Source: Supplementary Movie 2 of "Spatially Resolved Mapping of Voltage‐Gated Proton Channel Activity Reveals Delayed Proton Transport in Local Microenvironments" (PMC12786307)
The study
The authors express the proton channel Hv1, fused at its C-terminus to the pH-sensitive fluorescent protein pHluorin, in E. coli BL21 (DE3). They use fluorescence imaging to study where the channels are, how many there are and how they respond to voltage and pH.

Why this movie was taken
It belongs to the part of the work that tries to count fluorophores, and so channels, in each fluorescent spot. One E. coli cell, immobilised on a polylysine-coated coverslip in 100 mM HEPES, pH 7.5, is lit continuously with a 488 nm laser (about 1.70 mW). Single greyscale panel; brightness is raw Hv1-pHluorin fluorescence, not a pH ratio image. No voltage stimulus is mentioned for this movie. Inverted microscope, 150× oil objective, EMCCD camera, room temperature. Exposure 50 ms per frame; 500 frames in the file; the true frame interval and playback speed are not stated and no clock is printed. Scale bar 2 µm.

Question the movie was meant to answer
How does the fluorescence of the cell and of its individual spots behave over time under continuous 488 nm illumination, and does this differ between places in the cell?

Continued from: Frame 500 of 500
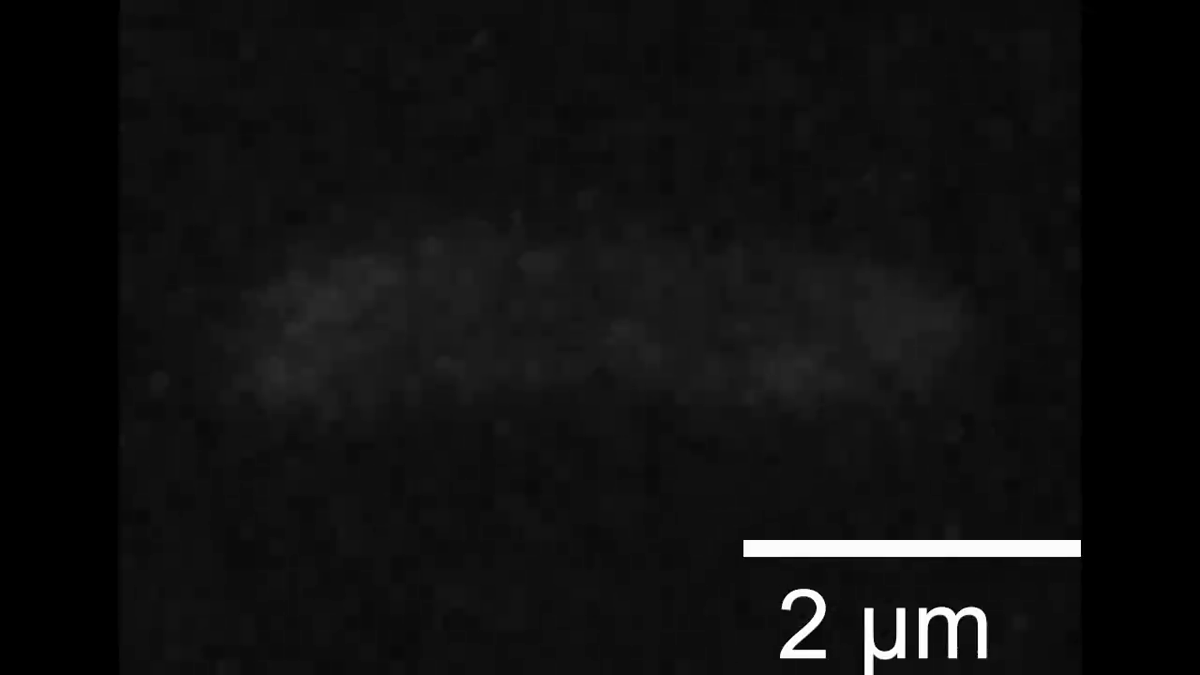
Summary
This E. coli cell carries Hv1, a voltage-gated proton channel, fused to pHluorin, whose brightness depends on intact chromophore number and local pH. Frame numbers serve as times because the interval is unknown. If each frame is one 50 ms exposure, the recording spans at least 25 s.

At frame 1 the fusion is concentrated in a polar patch, a neighbouring pole spot, a side-wall focus near the opposite pole and a faint mid-cell focus, above weaker cell-wide signal. Continuous 488 nm light then probably bleaches the chromophores. Whole-cell fluorescence falls almost as a single exponential, to about a third in 250 frames and about a sixth by frame 500, without reaching a plateau. The patch and pole spot lead early, the other end catches up by frame 159, and all sites finish with roughly 13 to 20% of their starting signal. The foci keep their places, so the assemblies appear confined. Nothing here reports channel gating.

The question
The movie answers this partly. Under continuous light the cell loses about a fifth to a quarter of its remaining fluorescence every 63 frames, throughout the recording. Places differ, but modestly and not for good: at frame 96 the end with the patch keeps about 60% and the other end about 74%, yet both keep about 55% at frame 159 and 14 to 16% at the end. The side-wall focus is usually the brightest after frame 33, and the mid-cell focus stays intermittently detectable, although their fractional losses resemble those of the rest of the cell.

The authors present this as stepwise photobleaching. The focus traces do contain abrupt lasting drops, in the side-wall focus near frames 100 and 210 and in the patch near 260. Those near 210 and 260 are shared by neighbouring foci and diffuse signal, so they cannot be single clusters losing chromophores; that near 100 is the best candidate, but nearby signal dips slightly too. After about frame 230 the side-wall focus shows no clear abrupt drop of a size these traces should reveal, about a twelfth of its starting height above the surroundings. The compressed movie therefore gives no secure fluorophore count.

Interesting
First, the foci hold their sites throughout, which could mean membrane clusters or aggregates. Brightness does not exclude aggregates, since another overproduced fluorescent fusion forms soluble, fluorescent ones in E. coli (PMC2957392). I am fairly sure of the confinement, but not of its cause. Bleaching one focus and watching for recovery would test exchange; lower expression and an aggregate marker would help separate the alternatives.

Second, the main fluctuation is a see-saw: patch, pole spot and the diffuse signal around them brighten and dim together while the side-wall focus tends to do the opposite, from the very first frames. I am fairly confident this is neither photon noise nor independent blinking. Changing illumination, focus or a rocking cell is likeliest. Fixed uneven light alone does not fit, because the two ends converge again. Fixed cells, immobile fluorescent beads beside the cell and a beam monitor would test it.

Third, the pole spot brightens near frames 355 and 400 while the patch beside it is still fading, then dims again. Blinking, arriving channels or a local focus change could explain it, and confidence in any is low. Uncompressed traces, dark intervals to look for recovery, and dual-excitation ratios with the cell's pH clamped would separate these.

